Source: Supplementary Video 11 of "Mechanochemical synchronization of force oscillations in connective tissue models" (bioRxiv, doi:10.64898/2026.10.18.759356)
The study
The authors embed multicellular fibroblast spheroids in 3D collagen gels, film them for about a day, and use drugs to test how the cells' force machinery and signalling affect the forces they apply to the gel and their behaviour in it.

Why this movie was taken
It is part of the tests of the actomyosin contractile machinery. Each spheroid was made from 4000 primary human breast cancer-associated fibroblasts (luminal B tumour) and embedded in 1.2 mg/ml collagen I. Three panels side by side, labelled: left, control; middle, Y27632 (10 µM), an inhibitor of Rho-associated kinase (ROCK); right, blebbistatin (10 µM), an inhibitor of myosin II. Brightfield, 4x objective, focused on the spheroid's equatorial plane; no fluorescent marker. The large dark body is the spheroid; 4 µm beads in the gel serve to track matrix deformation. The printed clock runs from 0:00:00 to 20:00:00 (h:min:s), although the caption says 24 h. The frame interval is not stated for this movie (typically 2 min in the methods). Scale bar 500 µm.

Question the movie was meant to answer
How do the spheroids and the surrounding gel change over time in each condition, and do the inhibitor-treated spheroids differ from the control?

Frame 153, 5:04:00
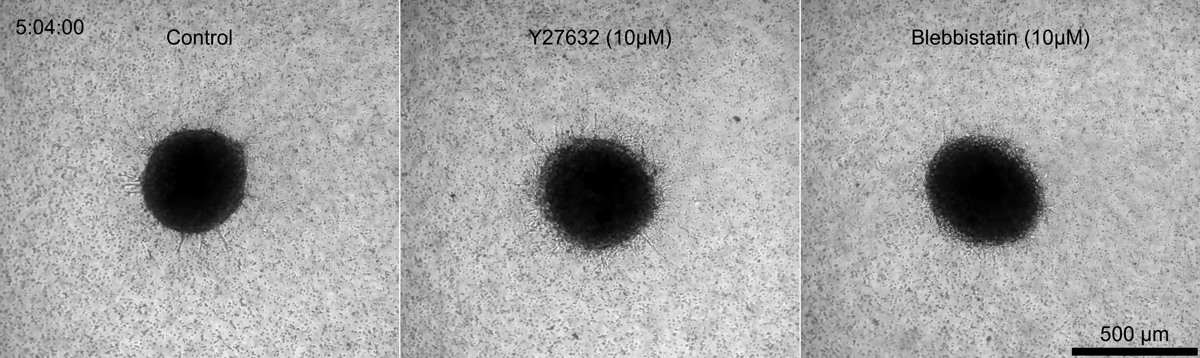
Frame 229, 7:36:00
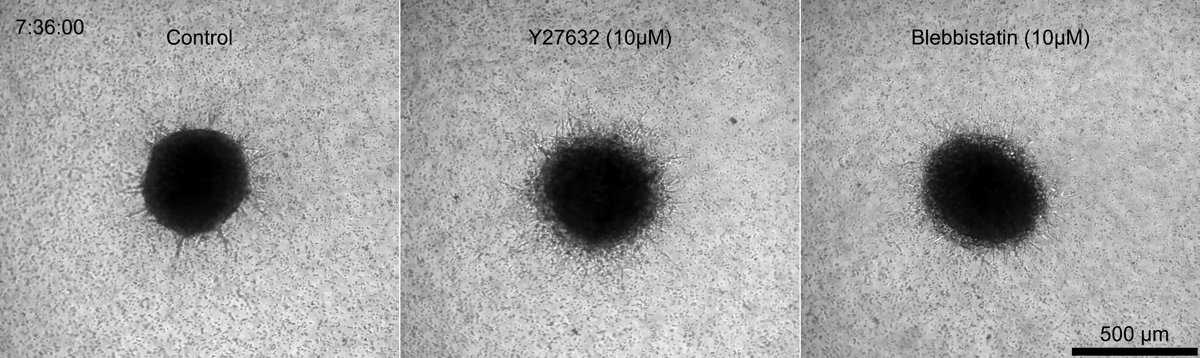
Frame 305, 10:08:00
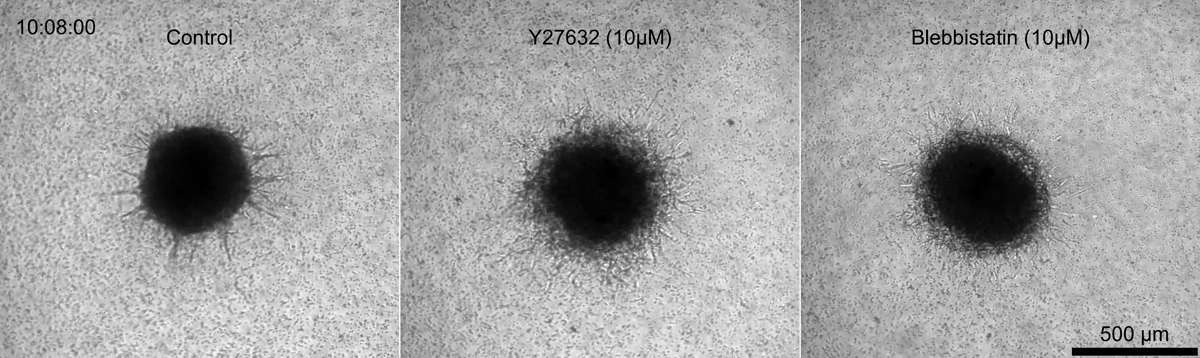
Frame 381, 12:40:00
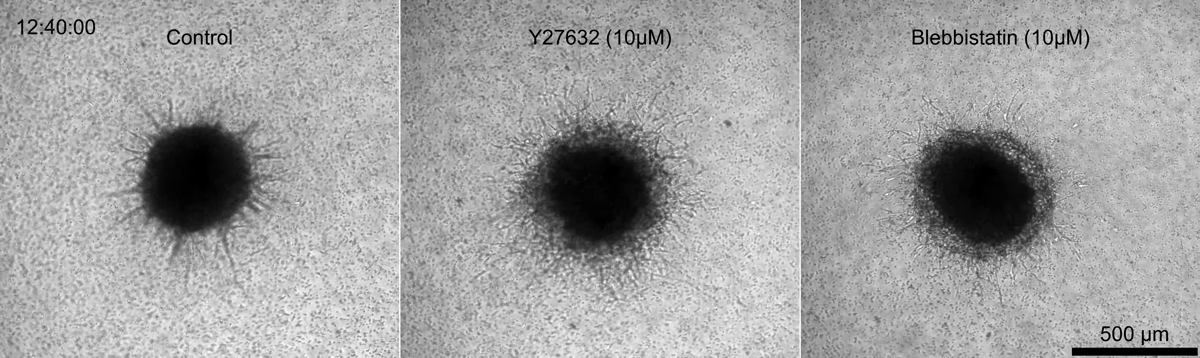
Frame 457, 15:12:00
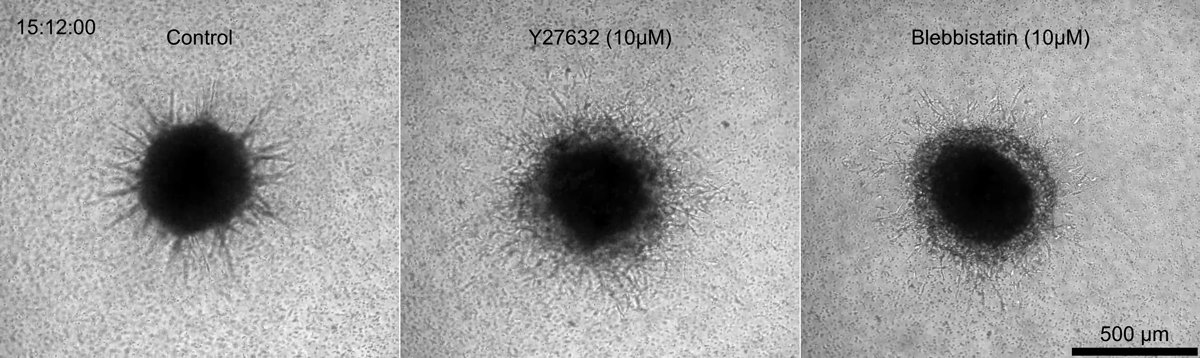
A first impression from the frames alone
Measured against the moving gel, control invasion may be the deepest by a wide margin. Strand lengths in the notes are in the laboratory frame. The gel is also moving inward, by about 220 µm in control, 80-90 µm under Y27632 and 30 µm under blebbistatin. A control tip more than 250 µm out at 20:00 may thus sit in collagen that began a couple of hundred µm farther away, whereas treated tips gain much less from this correction. The apparent richness of treated outgrowth could then coexist with less matrix crossed per cell. Part of the control strand could instead be collagen reeled in past stationary cells, which is a different invasion mechanism. This is inference from the reported displacements, not a direct measurement at the tips.

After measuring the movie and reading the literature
Gel pulling changes which cells look most invasive
In one movie the untreated clump of fibroblasts, whose cell tips look the least far out, ends with its tips in collagen that started at least as far away as in the ROCK-inhibited clump, but a clump that barely invades shows much the same gain, so most of it is gel being pulled in.

Limits first. The drug ranking rests on one spheroid per condition in one movie, with no replicate available; tips were picked by hand, unblinded, in projection; and the two ways of finding the front do not fully agree.

The first reader proposed that control cells invade deepest once inward gel motion is counted. I tracked the bead-laden gel and followed the collagen just ahead of each visible tip back to time zero. The tracker follows bead streaks and recovers a synthetic contraction within 4 µm.

The premise is right. Far gel moves inward about 220 µm in control, 95-100 µm with the ROCK inhibitor Y27632 and 31 µm with blebbistatin. In the laboratory frame the control tips are shallowest: 239 µm from the original edge, against 365 and 281. In original-collagen coordinates they become 456, 437 and 315 µm (24, 23 and 31 tips). Control rises above blebbistatin and ties with Y27632 (difference 19 µm, interval -37 to 73). A pick-free front favours control over Y27632 by 13 to 110 µm according to threshold, though its search range caps Y27632 and strained control gel mimics cells. So control is at least level with Y27632; a wide margin is not shown.

What the depth means is another matter. Collagen at the control edge at 20 h already came from 178-286 µm farther out, about as much as the 218 µm correction at the tips. The best check is SI Video 12: the ERK-inhibited spheroid (n = 1) barely invades, with 71 µm strands, yet scores 361 µm, above blebbistatin, 297 µm of it at its edge. The paper's force plots agree that this drug leaves contraction intact. I infer that material depth is largely collagen compacted onto the spheroid; the cause was not tested.

Reeling past slow cells is not excluded as a contributor. One clear strand moves outward about 220 µm in seven hours, but at two thresholds the median control front hardly advanced after 6 h while 82-116 µm of gel came in. Movement past gel per cell is unresolved.

Two of two further controls show large corrections (207 and 164 µm). The paper plots invasion as actin area relative to control and uses bead motion for force; I found no combination. Contraction and surface compaction of collagen are known (PMC4896628). What remains is a caution about reference frames with one worked case. Labelled tip cells and adjacent beads in 3D, across replicates, would decide.

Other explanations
1. Control deepest by a wide margin in material coordinates. Over blebbistatin yes (+141 µm hand-picked). Over Y27632: hand-picked +19 [-37, 73], against; pick-free +13 to +110 µm, for, but capped and strain-biased. About 20%.
2. Strands are collagen reeled past stationary cells, about 10% as the main mechanism. Against: one strand front (1 of 8 control kymograph angles, chosen because it is clear) moves outward from about 280 to 500 µm between 11 and 18 h in the laboratory frame. For: the median control front at threshold 0.6 did not advance at all from 6 to 19 h (-19 µm) while about 82 µm of gel came in, and at 0.7 it advanced 26 µm against 116 µm; the 90th-percentile front advanced 106 and 69 µm. So for the typical sector gel inflow can exceed laboratory advance, and reeling contributes substantially.
3. Control cells crawl farther through matrix per cell, about 10%, unresolved. The 90th-percentile movement past gel at 0.6 is 231, 229, 197 µm for control, Y27632, blebbistatin; at 0.8 it is 127, 166, 182.
4. Drift or tracking artefact for the displacement, under 5%: drift-corrected medians 456, 456, 317; synthetic test. Defocus hiding outlying control tips, and unblinded picks in projection, remain open.

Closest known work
Nearest opened: PMC4896628 (passages). Tumour spheroids contract collagen from seeding, condense it at the spheroid surface, and invade as contraction slows. Same: hauling and compaction at the surface. Differs: about 14 µm averaged displacement against about 220 µm here; no invasion depth in original-collagen coordinates in the passages read.
PMC13639091 (opened, passages): fibroblast spheroids with or without vimentin; inward bead displacement and expansion area measured separately, not combined in the passages read.
Not opened (abstracts in search): PMC11069407, PMC2764386, PMC3316584.
Left as new: only the numerical change of ranking under ROCK and myosin inhibition, and the ERK-inhibited counter-example. Four searches (27, 28, 29, 38) found no equivalent, which is weak evidence.

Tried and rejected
Wide margin over Y27632: not supported by hand-picked tips; the pick-free front leans towards control but is capped and strain-biased. Decorrelation front as a ranking: threshold-sensitive. Edge-to-tip span compared across drugs: dropped, because treated edges are moving cells. Material depth as a pure invasion measure: rejected on the ERK-inhibited spheroid. Rigid drift: no effect on the result.

